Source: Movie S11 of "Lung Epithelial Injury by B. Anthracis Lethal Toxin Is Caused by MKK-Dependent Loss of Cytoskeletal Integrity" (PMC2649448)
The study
Lethal toxin enters cells and cleaves most MAP kinase kinases (MKKs). The authors test what the toxin does to barrier function, the cytoskeleton and movement of human airway cells, and use MKK mutants that the toxin cannot cleave to ask which MKKs matter.

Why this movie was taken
It is the no-toxin condition for cells carrying the mutants, one of a set of four movies (EGFP alone or non-cleavable MKK1 and MKK2 with EGFP, each without or with toxin). The cells are SALE, an immortalized human lung epithelial line, on collagen-coated coverslips. They were starved for 3 h, then given medium with growth factors throughout the dish just before filming. Bright field, 20× objective, no fluorescence shown; single panel. One image every 30 s for 40 min; the printed counter runs from 00 to 40, apparently minutes. Scale bar 20 µm.

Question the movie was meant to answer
How do the shape, edge and position of untreated cells expressing non-cleavable MKK1/2 behave over time after growth factors are added?

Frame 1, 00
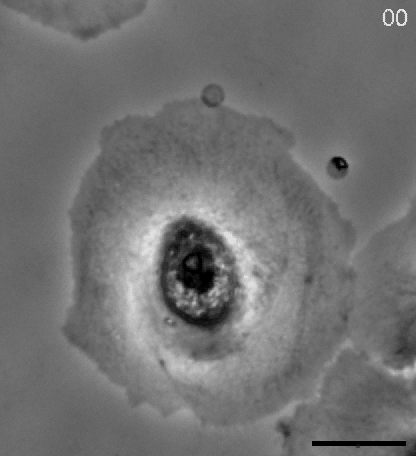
The system is a human lung epithelial cell crawling on collagen. Such cells normally advance by polymerizing actin against the front membrane, where Rac and Arp2/3 build a thin lamellipodium; integrin adhesions grip the collagen, and myosin II pulls the body and rear along. Growth factor receptors drive this partly through MKK1/2 and ERK, which in other cells promote protrusion and adhesion turnover. Lethal toxin clips off the MKKs' N-terminal docking site for their MAP kinases, which for MKK1/2 means ERK (PMC3041822). With no toxin here, endogenous and non-cleavable MKK1/2 should both be intact, so this film gives the baseline for the toxin-treated mutant cells. Because the growth factors are uniform, they supply no direction; any front must come from the cell itself or its neighbours.

Just after stimulation, the central cell is well spread, about 60 by 70 µm, with a broad thin sheet on all sides and no clear front or tail. Its free margin bears shallow lobes on the side away from the scale bar, perhaps early protrusions, and small points joined by concave arcs on the opposite side, suggesting tension between adhesions. It abuts neighbours on one flank. The dark, haloed oval is thick, granular material, probably the nucleus-containing cell body, though a rounded or engulfed cell is possible. One frame cannot show movement.

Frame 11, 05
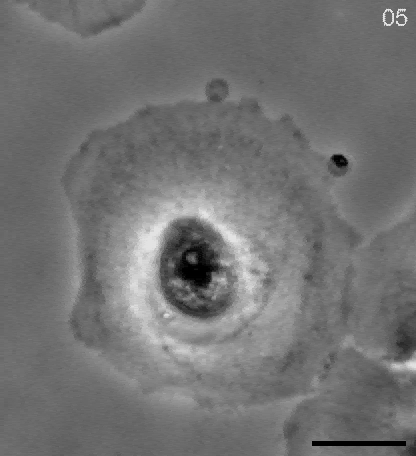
The cell is remodelling its free margin and starting to become asymmetric, without yet crawling. On the lobed side, the initial lobes merge into a smoother sheet, then the shoulders push outward by roughly 2 to 4 µm and small dark bumps appear along the rim, probably ruffles where the membrane folds up. Arp2/3-driven actin growth alternating with edge lifting would fit.

The opposite margin loses its small points and draws in by about 2 µm after allowing for slight field drift, suggesting that adhesions there let go under myosin tension. Between the outer shoulder and the remaining corner, the edge bows inward. Contact with the neighbours persists, and the cell body barely shifts, so the sheet is being redistributed before the body follows.

The weak front-to-back bias may be self-organized or biased by the neighbours. Its timing fits a growth factor response, but without an unstimulated comparison, spontaneous edge cycling remains possible. The fading body granules may partly reflect focus.

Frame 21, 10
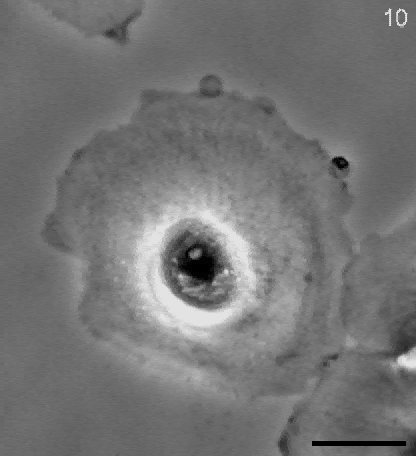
The cell is strengthening its front-to-rear bias, and rear contraction is now the largest change along its margin. Most of the margin opposite the free front pulls forward by about 4 to 5 µm, roughly twice as much as in the first five minutes; the remaining rear corner, probably better anchored, blunts and draws in by only 2 to 3 µm. This is consistent with myosin tension and adhesion release.

Actin-driven protrusion continues in patches. The central front gains only about 1 µm, apart from one lobe reaching about 3 µm. The shoulder nearer the neighbours fills out by about 4 µm, and on the opposite shoulder a dark-rimmed lobe pushes out by about 5 to 6 µm and extends along the edge, ending at a sharp notch. Such local bursts fit Rac–Arp2/3 activity spreading sideways, with probable ruffles where the rim lifts.

From about minute 7, the halo brightens most behind the cell body, whose rear edge moves forward by 1 to 2 µm. The body is therefore becoming more compact and perhaps thicker, though focus could contribute, and its centre still moves little.

Neighbour contact holds. Another nearby cell also forms a dark, pointed edge projection, so active margins are not unique to this cell.

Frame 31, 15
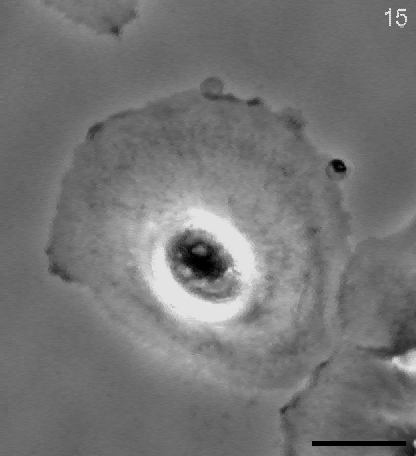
The cell is resolving into one broad front and a taut rear, mostly by smoothing and retraction rather than forward travel. Between about minutes 11 and 13 the rear corner disappears: its margin pulls in by roughly 4 to 5 µm and becomes a nearly straight diagonal edge, while the rest of the rear also withdraws by about 4 µm. A last cluster of adhesions probably let go, allowing myosin tension to straighten the margin. Meanwhile, the shoulder lobe spreads rearward by about 6 µm along the edge without pushing farther out, so its darkened tip now marks the boundary between protrusion and retraction.

The front gains little net ground. Its indentation fills in while the adjacent tab recedes, and dark, ruffle-like folds replace the advancing lobes, suggesting that actin assembly continues with less membrane anchored to collagen. One new bump still pushes out nearer the neighbours.

The cell body narrows, its halo thickens, and its outline comes to lie along the new rear. Its inclusion and dark core keep their arrangement, so the body is probably being reshaped by contraction rather than rotating. Measured against small spots fixed to the collagen, its centre creeps about 1 µm toward the front. A neighbour's dark rim extends along the persistent contact.

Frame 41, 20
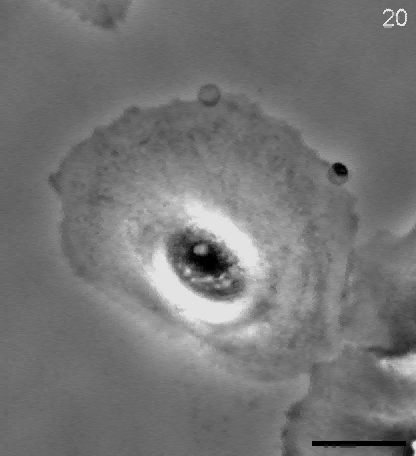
The cell keeps a protruding front and a contracting rear, but growth at the front comes as a short wave rather than a steady advance. Around minutes 15 to 16, thin scalloped lobes burst past the dark ruffles. Lobe growth then reaches the shoulder away from the neighbours, where the edge gains about 2 µm, while the first lobes merge and partly recede. Rac–Arp2/3 activity spreading sideways and then shutting down locally could explain this; the ruffles fade as the membrane settles or is resorbed.

The rearward end of the earlier shoulder lobe now withdraws by 3 to 4 µm, so its adhesions were probably short-lived and the protrusion–retraction boundary shifts forward. The taut rear behind the body also draws in by about 3 to 4 µm, and less toward the neighbours, so contraction still outpaces front growth. A bright ridge appears behind the cell body, perhaps where retracting cytoplasm thickens.

The body creeps about 1 µm toward the front relative to spots fixed to the collagen, its long axis roughly parallel to the taut rear. The lower neighbour's dark rim flattens and spreads toward the cell, keeping them in contact.

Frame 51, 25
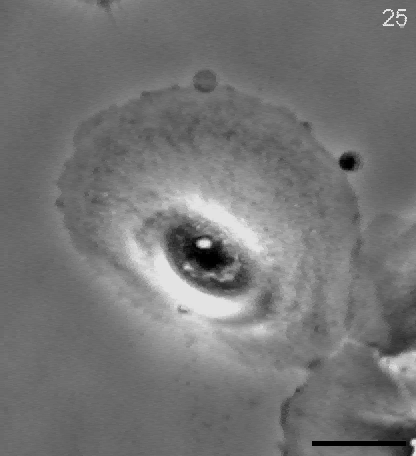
The cell now couples front growth to rear withdrawal, becoming fan-shaped and beginning to translocate. The front extends by about 2 to 3 µm across much of its arc, mostly before minute 22; its scalloped lobes then merge into a smoother thin rim ahead of darker, ruffle-like texture. This fits actin assembly becoming better coordinated, with more of the membrane perhaps held on collagen.

Both ends of the rear draw in by roughly 3 to 5 µm, and the side tip on the margin away from the neighbours recedes by 1 to 2 µm. As the rear closes on the cell body, dark tapered material appears at both body ends, parallel to the rear margin. Myosin contraction gathering cytoplasm into a transverse band, as in fan-shaped keratocytes, is a plausible cause.

The body centre shifts forward by only about 1 µm, near the limit set by drift, so it still lags. The side neighbour spreads along the flank, and contact holds.

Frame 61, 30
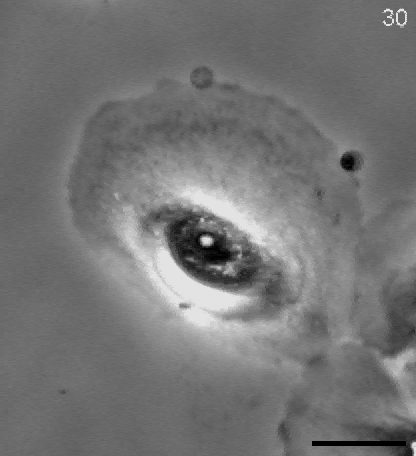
The cell is consolidating its fan shape: the front gains a little ground while the side away from the neighbours and its adjoining rear pull in. Around minutes 26 to 28 new lobes break out on that shoulder and along the front, then mostly flatten into a smooth rim, another short protrusion wave that fits patchy Rac–Arp2/3 activity. Net advance is only about 1 to 1.5 µm, clearest nearer the neighbours, with a few small ruffle-like patches left on the rim.

The side tip withdraws by about 2 to 3 µm and the adjoining rear by roughly 3 µm, narrowing the sheet, probably as adhesions release under myosin tension.

The dark arms at both ends of the cell body thicken and join it, forming a spindle nearly 40 µm long parallel to the rear. This supports transverse gathering of cytoplasm and weakens the idea of a separate rounded or engulfed cell. The body moves forward by only about 1 µm, still near the limit set by drift, and neighbour contact holds.

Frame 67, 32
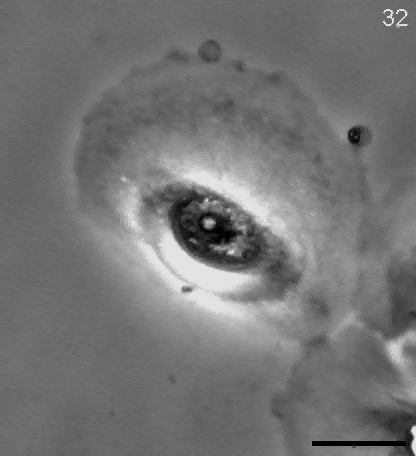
The cell makes another short front-directed protrusion while its body stays nearly put. Neighbours and cell body all shift by about 3 to 4 µm in the same direction, so most of the apparent travel is field drift. Relative to the body, the front rim gains about 1 to 2 µm, mainly between minutes 31 and 32. Two small spheres keep pace with the rim, as if stuck to the membrane or pushed by it, so they are not fixed landmarks.

The advancing front becomes more domed, and several small dark bumps line it by the end, probably ruffles where Rac–Arp2/3-driven membrane lifts. The shoulder away from the neighbours rounds off and its flank draws in by about 1 µm, continuing the narrowing, perhaps through adhesion release and myosin tension.

The spindle-shaped body and its distance from the rear hardly change, so rear contraction has probably slowed. Contact with the neighbours persists, and the lower neighbour's free edge pushes out slightly.

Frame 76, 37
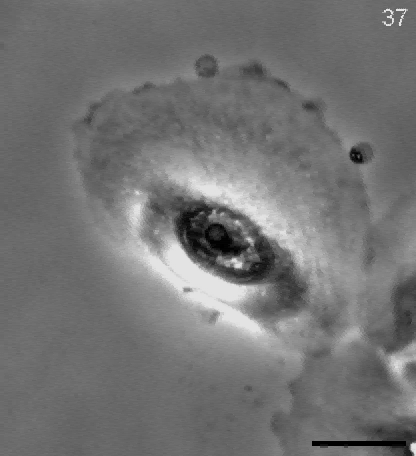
The cell reshapes its front while rear contraction, which had seemed to slow, resumes and the body advances. Body, neighbours and spots fixed to the collagen shift back together by about 3 µm, mostly after minute 35, so this is field drift rather than reversal of the cell. Relative to the body, the front shoulder nearer the neighbours advances by roughly 2 to 3 µm, while the stretch toward the other shoulder flattens and recedes by 1 to 2 µm and the flank below it draws in, leaving a sharper corner. Dark folds now stud much of the rim, consistent with patchy Rac–Arp2/3-driven protrusion in which some membrane lifts instead of sticking to collagen.

The rear closes on the body by about 1.5 to 2 µm, narrowing the haloed gap; myosin tension with adhesion release would explain this. Measured against the collagen spots, the spindle-shaped body moves about 1.5 µm toward the front in four and a half minutes, its quickest sustained advance so far. Rear retraction is therefore now accompanied by real, if slow, travel that the opposite field drift hides.

Around minute 35 a round inclusion in the body turns from bright to dark, more likely a change in height or focus than in contents. Neighbour contact persists.

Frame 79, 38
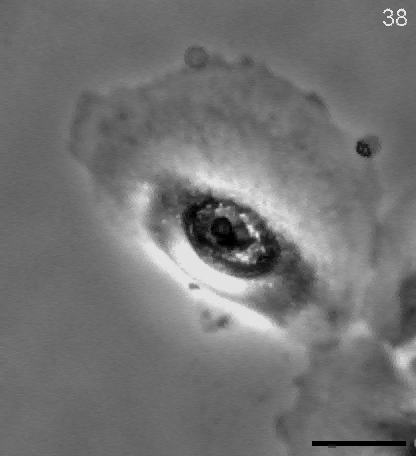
The cell restarts protrusion at the shoulder away from the neighbours, the corner next to the stretch of front that had just flattened. Over about a minute and a half, a thin sheet spreads there by roughly 2 to 3 µm, after allowing for about 1.5 µm of shared field drift. A line inside it probably marks the former margin. That speed fits a fresh burst of Rac–Arp2/3-driven lamellipodial growth, and the dark folds that studded this corner disappear as the sheet extends.

The adjoining front stays where it was and looks concave because the corner pushes past it, while most folds elsewhere shrink or fade, so protrusion has again shifted around the rim rather than advancing everywhere. One attached sphere moves about 3 µm sideways along the edge toward the new lobe, suggesting loose attachment; the other stays put.

The spindle-shaped body, the taut rear and the neighbour contact barely change relative to one another, so this burst widens the fan without yet carrying the body forward.

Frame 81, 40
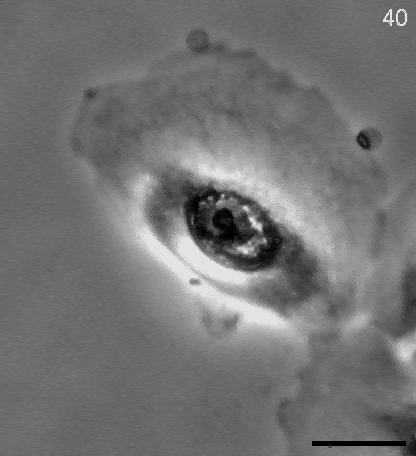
The cell shifts protrusion back to the central front while the new shoulder lobe stalls. Body and neighbours move together by about 2 µm, and spots fixed to the collagen move with them, so that travel is drift. Relative to the body, a lobe beside the foremost sphere gains about 1.5 to 2 µm, turning part of the concave front convex. The shoulder corner recedes by about 2 µm, its inner line fades and a dark fold appears at its tip, as if Rac–Arp2/3 activity there waned and weakly anchored membrane lifted. The flank below the other sphere bulges about 1.5 µm toward the neighbour.

The spindle-shaped body and taut rear keep their arrangement, and neighbour contact holds; the body has paused since about minute 37. Over 40 minutes the cell has turned a broadly spread sheet into a polarized fan through patchy protrusion and sustained rear retraction, and its body has crept about 6 µm over the collagen toward the front, nearly all of it after minute 10. Without toxin, this cell therefore stays adherent, spread and dynamic, and slowly motile; what the MKK mutants contribute cannot be read from this film alone.

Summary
A lung epithelial cell turns a nearly symmetric spread into a polarized fan, probably by actin growth at one margin and myosin tension plus adhesion release at the opposite one. At 00 it is flat on all sides. By 05–10 the free front puts out lobes while the opposite margin draws in; between 11 and 13 its last corner vanishes, leaving a taut rear. Front growth then comes in local bursts (15–16, 20–22, 26–28, 31–32, 37–40), often ending in ruffle-like folds. From 25 cytoplasm gathers into a transverse spindle, and by 37 a bright rear ridge lies close behind it.

Polarization is mainly loss of the rear sheet: body-to-rear distance falls from roughly 31 µm to 23 µm at 15 and 15 µm at 40, allowing a few micrometres for the halo, while body-to-front distance stays near 35 µm. Over the collagen, the central front gains only about 1 µm before 20 and then 5–6 µm by 37. Neighbour contact persists.

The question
Largely answered for this cell. Without toxin, it stays spread and attached, keeps remodelling its edge, and changes from rounded (00) to straight-backed (15) to fan-shaped (25–40). Small spots fixed to the collagen separate travel from field drift: the body hardly moves before 10, then creeps about 6 µm toward the front by 37, roughly 0.2 µm/min, and pauses.

The movie cannot show that growth factors caused the change, as there is no pre-stimulation period, nor that MKK1/2 mutants contributed; its EGFP is not shown. The companion films, one main cell each, set it in context. The EGFP-only cell without toxin also turns from round to a fan with a transverse spindle and travels farther, about 30 µm. The toxin-treated EGFP cell throws out large dark protrusions on changing sides, forms no lasting rear and moves only 2–3 µm. The toxin-treated mutant cell is already a fan at 00 and moves about 16 µm. Single cells cannot give rates, but polarity of the kind seen here is present with MKK1/2 spared.

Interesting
First, rear retraction precedes front advance and is fastest at 5–15. Contractility may set polarity here: in Dictyostelium, myosin II-driven rear retraction starts migration away from a repellent (PMC5863766). MKK1/2 could act at both ends, since MEK inhibition in Cos7 cells roughly halves protrusion and retraction speeds, and RSK, downstream of ERK, raises myosin tension (PMC6635457). I am confident of the geometry, less of the cause. Rho-kinase or myosin inhibition should preserve the rear corner; a myosin reporter should show whether enrichment precedes retraction.

Second, the outline of the cell body goes from nearly upright to parallel with the new rear, mostly between 7 and 13, before the spindle arms form. An inclusion and the dark core inside do not swing with it, so reshaping, with the halo hiding part of the body, fits better than rotation of the nucleus. A DNA dye with an actin reporter would test this.

Third, protrusion shifts around the rim, for example to the outer shoulder at 38 and back to the central front by 40. Local Rac or ERK pulses could drive this, or adhesion could fail locally. I am fairly sure of the pattern, unsure of the mechanism. Kymographs with Rac and ERK biosensors, with and without MKK inhibitor, would separate these.

